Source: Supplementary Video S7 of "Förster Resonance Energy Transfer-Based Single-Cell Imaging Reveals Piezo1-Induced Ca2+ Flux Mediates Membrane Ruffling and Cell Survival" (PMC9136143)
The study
The authors use fluorescent biosensors and live imaging of single cultured cells to study Piezo1, a mechanosensitive cation channel that lets in calcium. They open it with the chemical agonist Yoda1 and look at calcium, signalling proteins and the behaviour of the cell edge.

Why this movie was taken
It is one of seven movies comparing conditions (control, Yoda1, Piezo1 knockdown, without or with calcium in the medium, dominant-negative Rac1, dominant-negative RhoA). Here a human MCF-7 breast cancer cell carries RhoA N19, a dominant-negative RhoA, and GFP-cortactin, shown in grey; cortactin is an actin-associated protein used as a marker of membrane ruffles. The cell is in CO2-independent medium at 37°C and receives 1 µM Yoda1; the label "+ Yoda1" marks the treatment. Single panel, fluorescence microscope. The printed clock runs from 00:00:00 to 00:31:00, read as 31 min, which would be about 30 s per distinct frame. No scale bar is visible.

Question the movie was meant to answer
With RhoA function blocked, what, if anything, happens at the cell edge and to the cortactin signal after Yoda1 is added?

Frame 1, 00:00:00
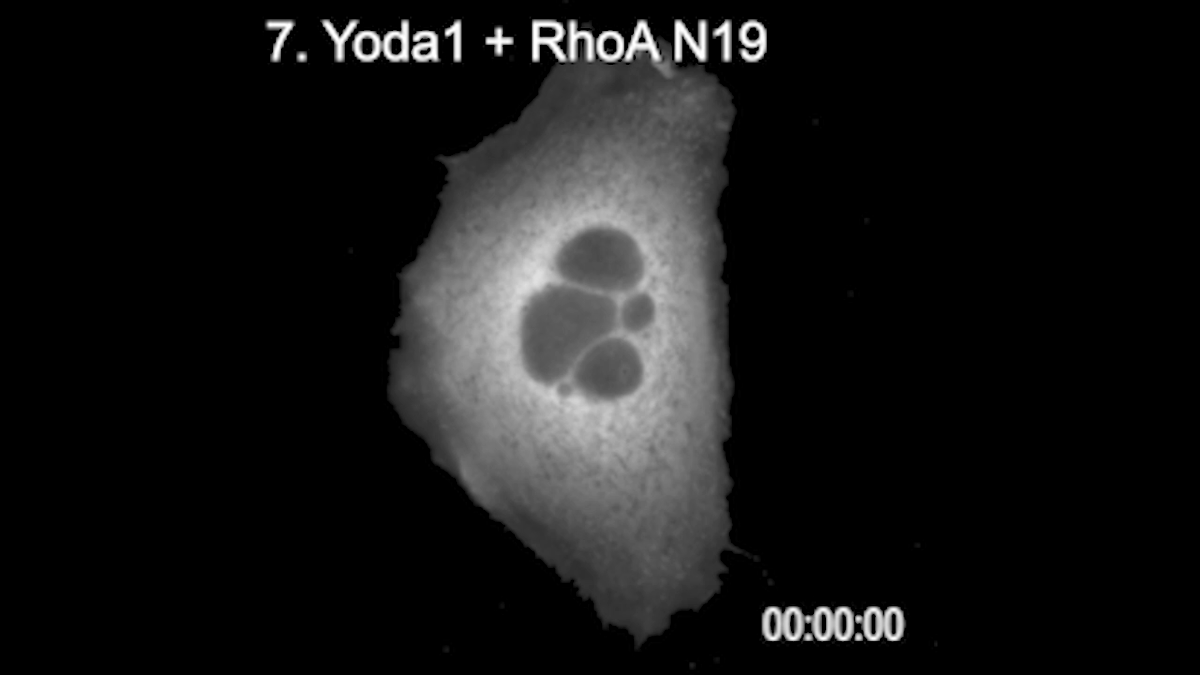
This MCF-7 cell links a membrane channel to the actin machinery at its edge. Piezo1 normally opens under membrane tension and admits calcium; Yoda1 favours its open state without a mechanical push. Calcium can then alter Rho-family GTPase signalling: Rac1 typically drives branched Arp2/3 actin networks that push out lamellipodia and ruffles, while RhoA promotes formin-built filaments and myosin contraction. Cortactin binds and stabilises branched actin, so GFP-cortactin should concentrate wherever ruffles form. RhoA N19 sequesters the exchange factors that activate RhoA, and the experiment asks whether the edge can still respond without that activation.

At time zero, with no "+ Yoda1" label yet, the cell is well spread and most of its edge looks quiet. One short cortactin-bright fold at one pole is the exception, probably a small spontaneous ruffle. Most cortactin is in the cytoplasm, brightest around the cell centre where the cell is probably thickest, and the thin margin is dim, with no continuous cortactin-rich rim. Small spikes and one thin fibre at the margin are probably adhesion points or retraction fibres. Cortactin is depleted from several unequal, rounded central compartments, probably multiple nuclei or nuclear lobes with micronuclei, although some could be vacuoles. Blocking RhoA is known to make cytokinesis fail, which could explain multinucleation, but a single frame cannot show that history.

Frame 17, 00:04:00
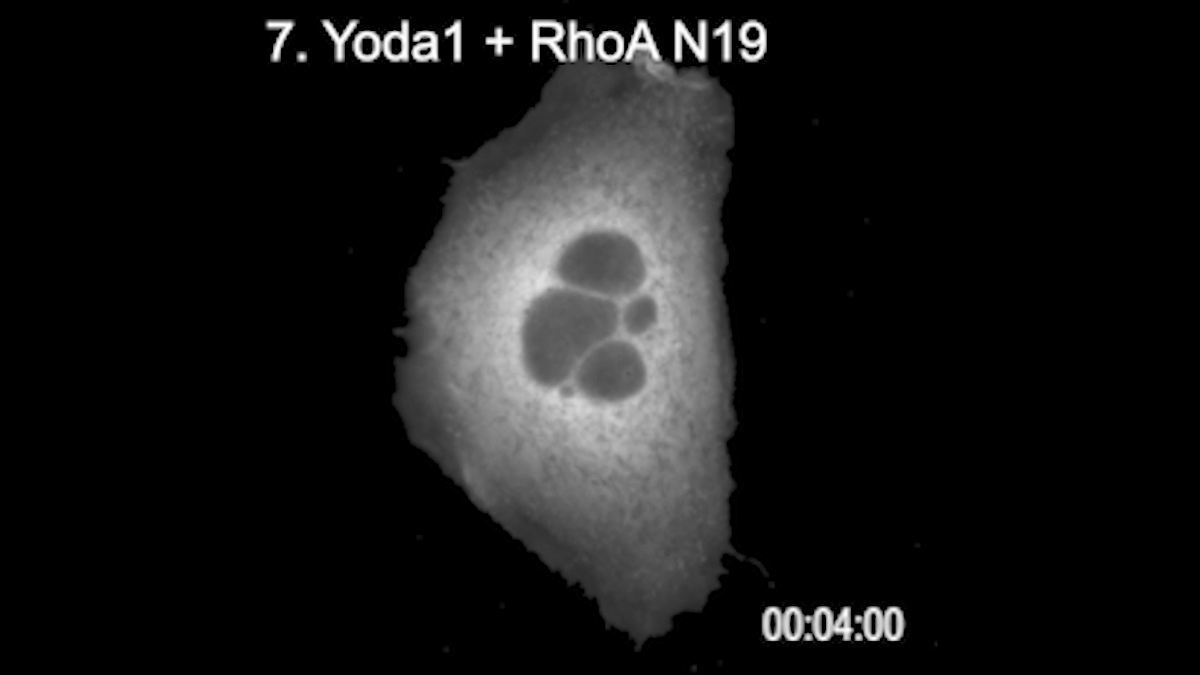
Before Yoda1, the cell keeps a low, local level of edge activity. At one pole, the small cortactin-rich fold shifts and changes shape over these four minutes, and by now a second bright strip lies beside it along the margin. This is probably spontaneous ruffling, with branched actin recruiting cortactin as a membrane sheet lifts and folds back, although extra thickness in the fold also adds signal.

On the side left of the nuclei, one stretch of margin slowly draws in by a little under a fifth of the largest nucleus's width, leaving short spikes where adhesions probably still hold, while the stretch just below it creeps outward by about as much. Gain and loss therefore nearly balance, and the cell's footprint stays constant. Blocking RhoA activation has not frozen the edge; residual contractility or simple loss of protrusion could explain the retreat. Elsewhere cortactin remains mostly cytoplasmic, with no continuous bright rim. With "+ Yoda1" still absent, this is the baseline: any drug response must exceed this one-pole ruffling and slow local drift of the margin.

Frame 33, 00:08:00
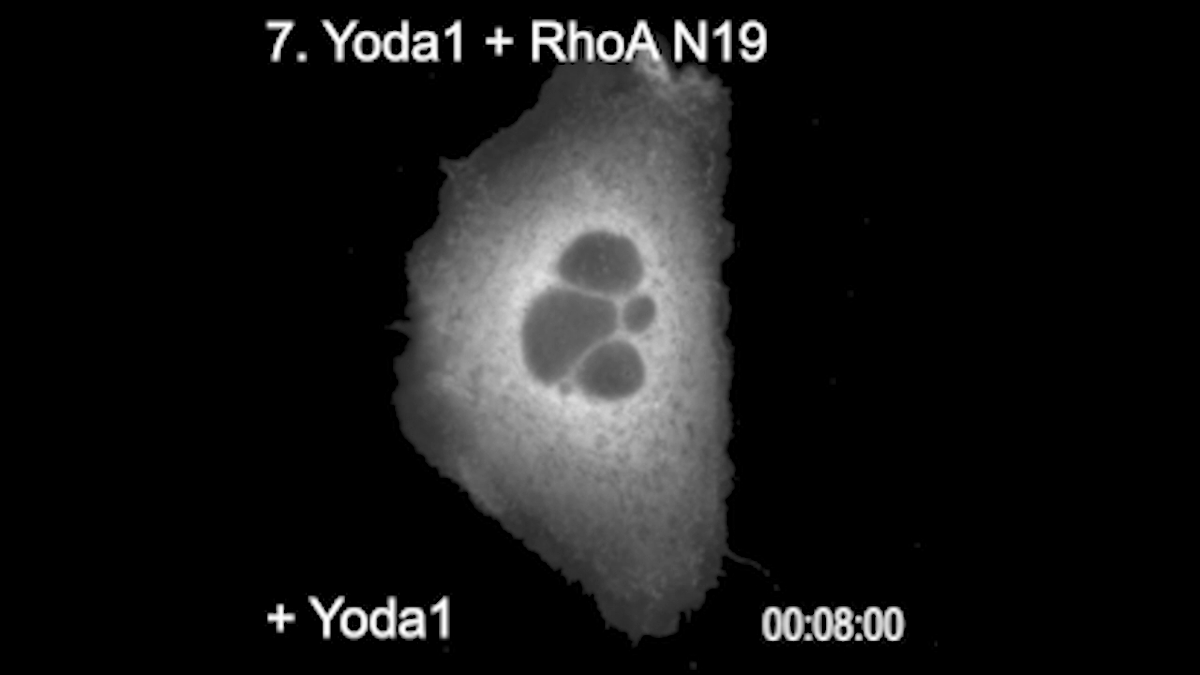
The cell is starting to respond at its edge within about three minutes of Yoda1, whose label first appears at 00:05:00, although RhoA activation is blocked. Until about 00:07:00 the main activity is still shape change in the pole fold that was ruffling at baseline. By 00:08:00 that pole carries a broader, crumpled cortactin-rich area, and small cortactin patches and scalloped margins have appeared along both long sides. The spread to previously quiet edge makes this more than a continuation of the one-pole ruffling.

Piezo1 opening should raise calcium within seconds, so the lag of minutes probably reflects the steps that follow: GTPase signalling, perhaps through Rac1, then Arp2/3 branching and cortactin recruitment. Calcium and Rac1 are not measured here, and disturbance from adding the drug could contribute. The response is still modest: the cell has barely changed its outline, and most cortactin remains cytoplasmic. A few bright specks over one nucleus are probably patches on the upper cell surface.

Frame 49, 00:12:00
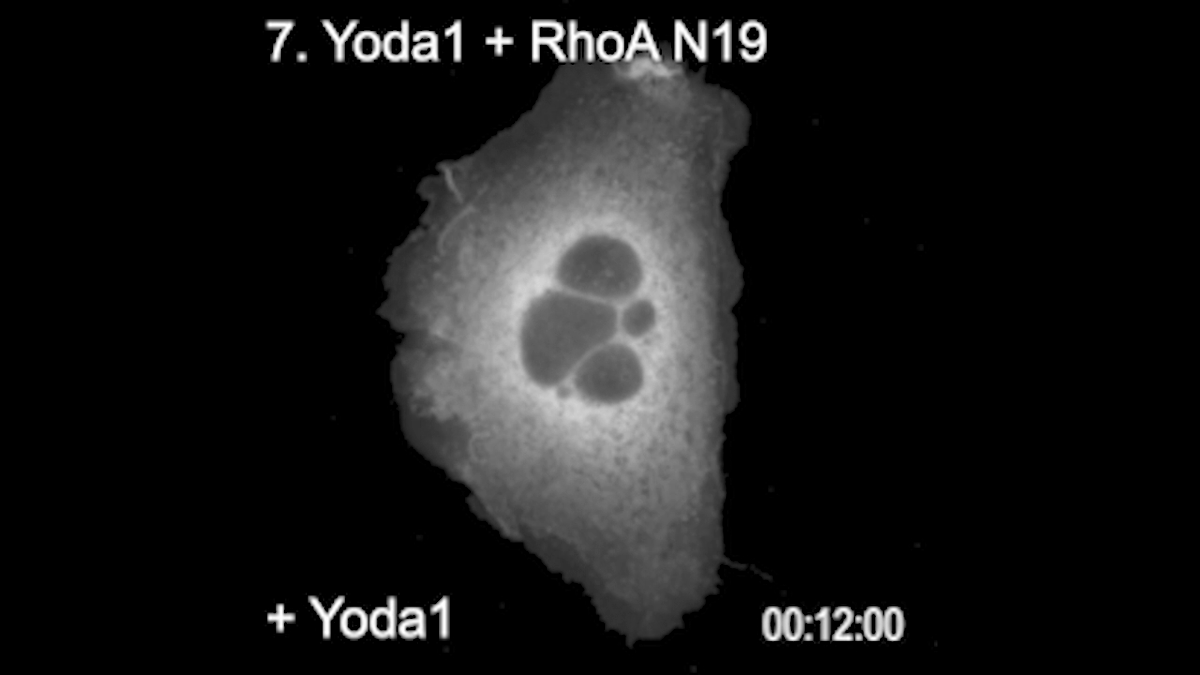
The cell has moved from small edge patches to real protrusion, so blocking RhoA activation does not prevent it from pushing its margin outward; its footprint is already about 4% larger than before Yoda1. The flank left of the nuclei bulges from about 08:30. By 09:30 a lobe is growing beside the ruffling pole, and over the next minutes the opposite long side fills out into broad, shallow lobes. These sheets are dim, as expected for thin lamellipodia, and advance gradually, which fits Arp2/3-driven actin growth better than fast pressure-driven blebbing.

Lower on the left flank, a small cluster of cortactin patches grows from 08:30 into a broad, crumpled, cortactin-rich field by 12:00, lying behind the margin with a dim sheet below it. This is probably a crowd of ruffles on the upper surface, and it is the most extensive cortactin gathering of these minutes. Higher on the same flank, cortactin-rich lines appear near the former margin and just inside the new sheet, probably where the sheet folds up or back against the older cell body.

The pole fold has become more compact, while the smooth margin between it and the left flank and the far pole change little. Protrusion is therefore local, perhaps set by where Rac1 is active or adhesions allow it.

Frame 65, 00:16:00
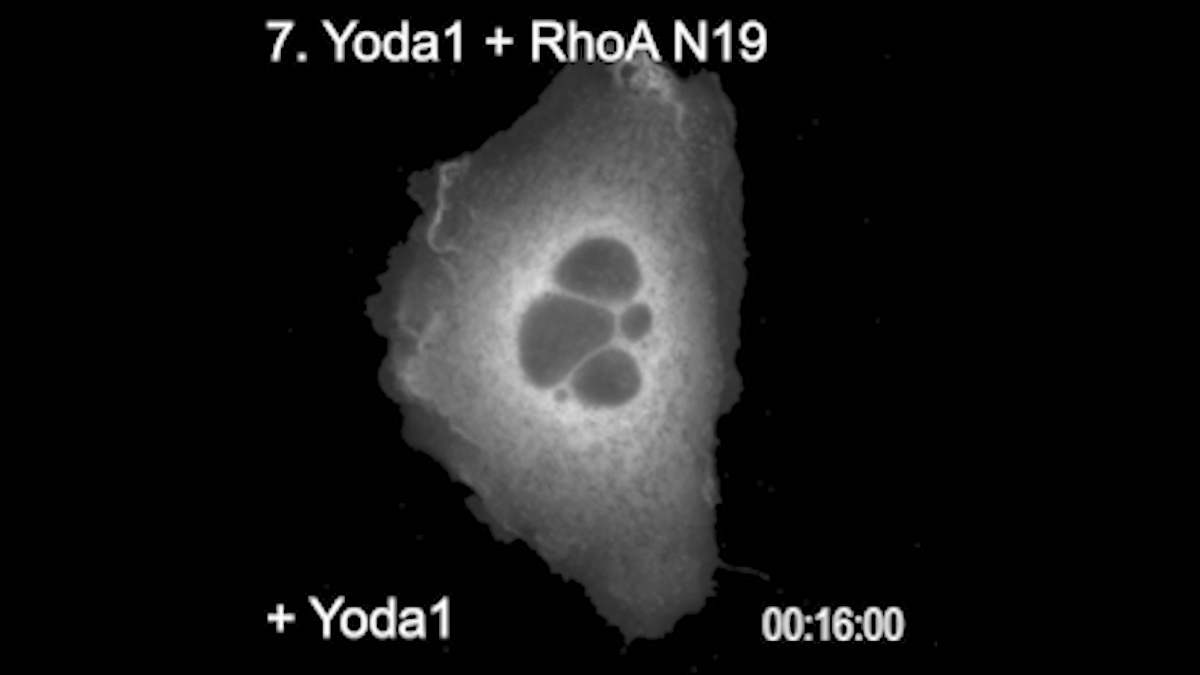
About ten minutes into Yoda1, the cell is still cycling between pushing its edge out and folding it back, so the response is sustained without normal RhoA activation. The lobe beside the ruffling pole draws in from about 13:00, gaining a cortactin-rich rim as it does. It has flattened again by 16:00, probably because the sheet lifted and folded where it was weakly attached. The gap below it fills, and separate lobes on that half of the long side merge into one dim, nearly continuous lamellipodium.

On the left flank, the margin creeps outward while cortactin gathers behind it into a longer, more continuous line, which is probably a ruffle ridge on the upper surface. Lower down, the crumpled cortactin-rich field shifts toward the margin and condenses, so that by 16:00 it ends in a bright border behind a narrow dim sheet. The pole fold also extends inward and from about 13:00 encloses small dark, rounded spaces; these may be cup-shaped ruffles, but uptake of fluid is not shown.

Toward the far pole the cell does the opposite: the long side opposite the left flank draws in slightly there, while the tip of its thin fibre stays put, as expected for a retraction fibre still stuck to the substrate. Protrusion thus remains regional, and most cortactin is still cytoplasmic.

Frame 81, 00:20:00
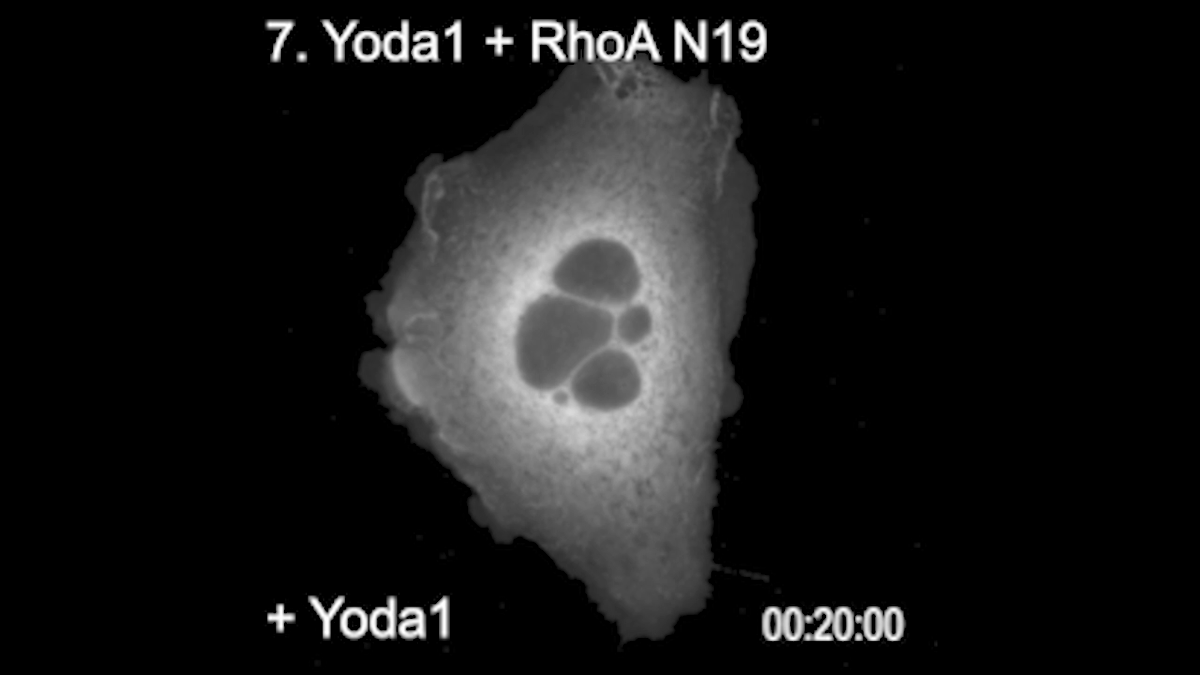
The cell is now replacing its ruffles rather than adding to them, about 15 minutes into Yoda1, so the branched-actin response keeps renewing itself without normal RhoA activation. The long cortactin ridge on the left flank forks by 17:00, breaks up by 18:00, then gives way to a shorter line nearer the margin by 20:00. Turnover within a minute or two fits cortactin leaving as one actin network disassembles and joining as another assembles.

On the opposite long side, a smooth dim lobe advances near the ruffling pole from about 18:00, with cortactin-rich lines just behind it, repeating the sheet-then-fold pattern. The pole fold itself fades to thin strands around dark spaces, so its activity has probably declined as its neighbour's rose.

Lower on the left flank, the bright border left by the crumpled ruffle field smooths between 16:30 and 17:30 into a broad, crescent-edged swelling that persists. It grows out of a cortactin-rich zone and sits behind a dim sheet, not at the free edge, so a thick ruffle or a ridge of cytoplasm behind a lamellipodium fits better than a new bleb, although thickness alone could brighten it.

Toward the far pole the body is slowly narrowing as both sides draw in, so part of the cell retracts while the rest protrudes.

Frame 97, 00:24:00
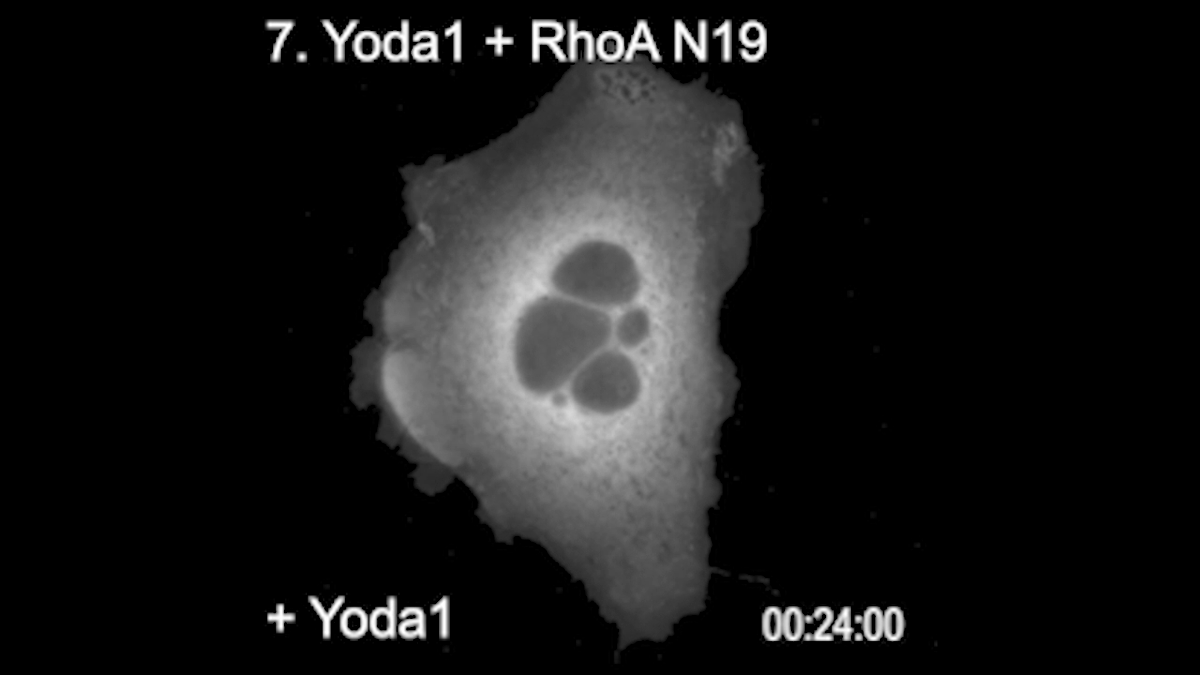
The cell is shifting from sharp ruffles toward broader bulging and spreading on its left flank, about 19 minutes into Yoda1. The smooth swelling there lengthens along the flank and moves slightly outward by 00:24:00, while thin, dim lobes grow beyond it. Its brightness fades gradually inward from a crisp outer border, so it is probably thick cytoplasm advancing behind lamellipodia, rather than a narrow cortactin-rich ruffle. An ordinary bleb usually retracts within a minute or two; this one has lasted about seven, although low RhoA-driven contractility could slow retraction.

Ruffles still turn over nearby: the small curved one above the swelling fades by 00:22:00, and the upper line shortens to a patch. On the opposite side, cortactin lines consolidate by 00:22:00 and crumple into a compact patch by 00:24:00, as the lobe's upper part advances and its lower part withdraws.

At the pole, dark rounded spaces outlast the fold's strands. They may be macropinosomes, but their closure and uptake are not shown.

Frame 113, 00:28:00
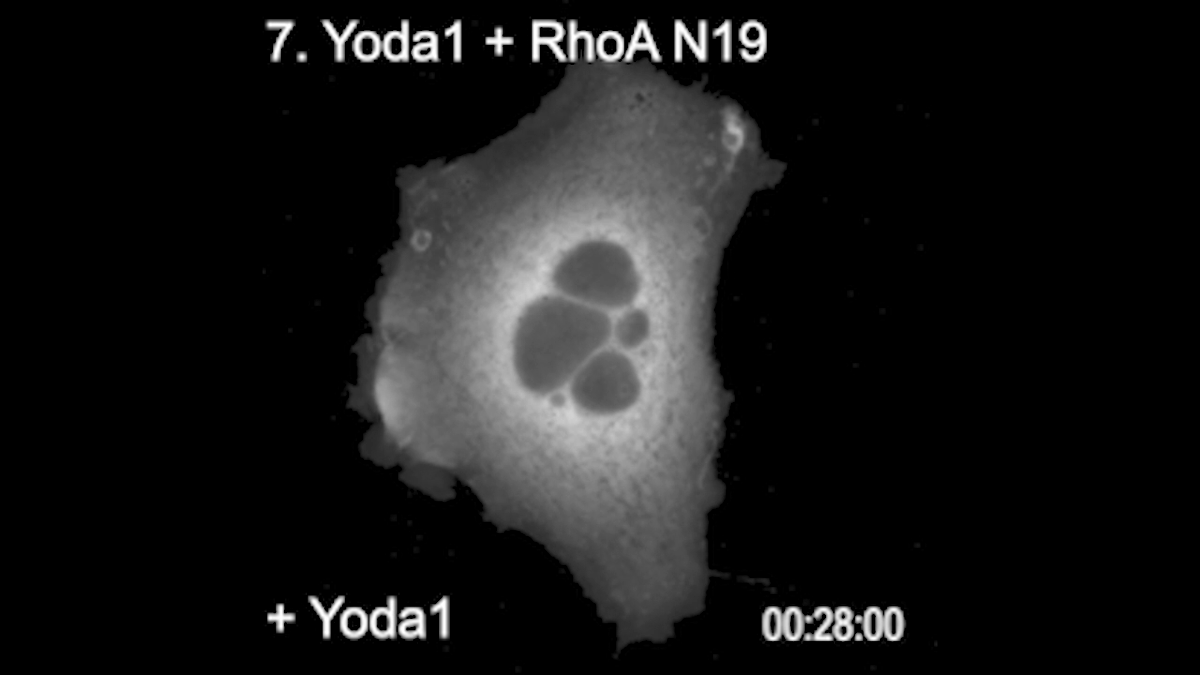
The cell is now closing some ruffles into ring shapes while one corner advances and the margin beside it withdraws, about 23 minutes into Yoda1. In the lobe near the ruffling pole, the cortactin patch lengthens and brightens toward the margin by 25:00, branches into strands by 26:00, and forms a ring by 27:00 that tightens and brightens by 28:00, with fainter spots and a ring trailing inward. On the left flank, the small upper patch curls into another ring between 27:00 and 28:00. These are probably cup-shaped ruffles or new macropinosomes coated with branched actin, although sealing and uptake are still not shown.

Below that ruffle, the lobe's margin draws in to a concave edge, while the corner just above pushes steadily outward, by about a quarter of the largest nucleus's width since 24:00, and sharpens to a point. The pointed tip is therefore growing, not merely left behind by an adhesion. The nearby retraction proceeds despite RhoA N19, through residual contractility or lost protrusion.

Most of the pole's dark spaces vanish together between 27:00 and 27:30, leaving a small cluster. If they were vesicles or cups, losing so many within half a minute suggests collapse or reopening to the outside, rather than each moving away. The left swelling shortens and rounds, while dim lobes beyond it keep reshaping.

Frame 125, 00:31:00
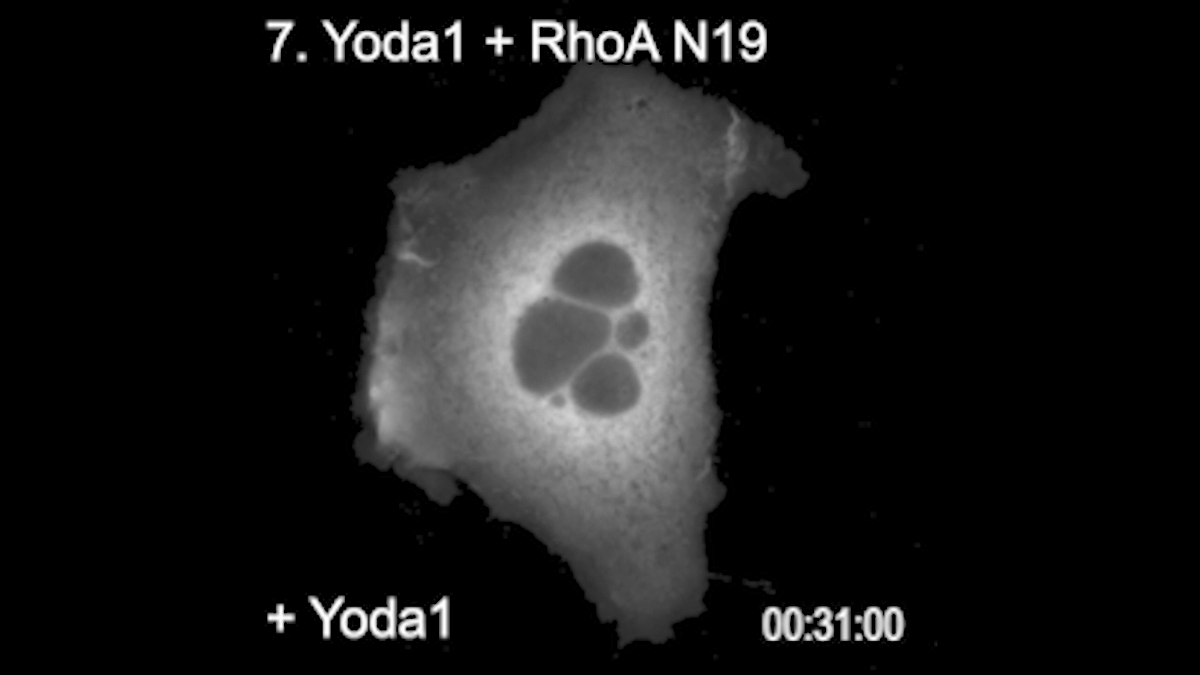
The cell is still pushing out new membrane 26 minutes into Yoda1, so ruffling and protrusion outlast the drug's addition without normal RhoA activation. The pointed corner near the ruffling pole keeps growing at a similar pace and broadens into a thin, dim lamellipodium by 31:00, while the margin just below it still draws in slightly. At its base, the cortactin ring blurs into a patch by 29:30, then spreads into a line along the lobe. The left-flank ring is still closed at 29:00, turns faint with a small dark centre by 29:30 and is gone by 30:00, as a short ruffle sharpens beside it. Neither ring is seen moving inward, which favours transient cup-shaped folds. Fading alone does not settle it, because newly sealed macropinosomes also shed their actin coat (PMC8590015).

The left swelling narrows toward the margin. Since Yoda1 the cell's footprint has grown by about 8–9%, yet its body near the far pole is roughly a quarter narrower, so the response is regional remodelling with gain and loss on different sides. Rac1–Arp2/3 activity is the likely driver but is not measured. In A431 cells Yoda1 instead reduced growth-factor-induced Rac1 activation (PMC9012786), so the link may depend on cell type. How fully N19 blocked RhoA is also unknown.

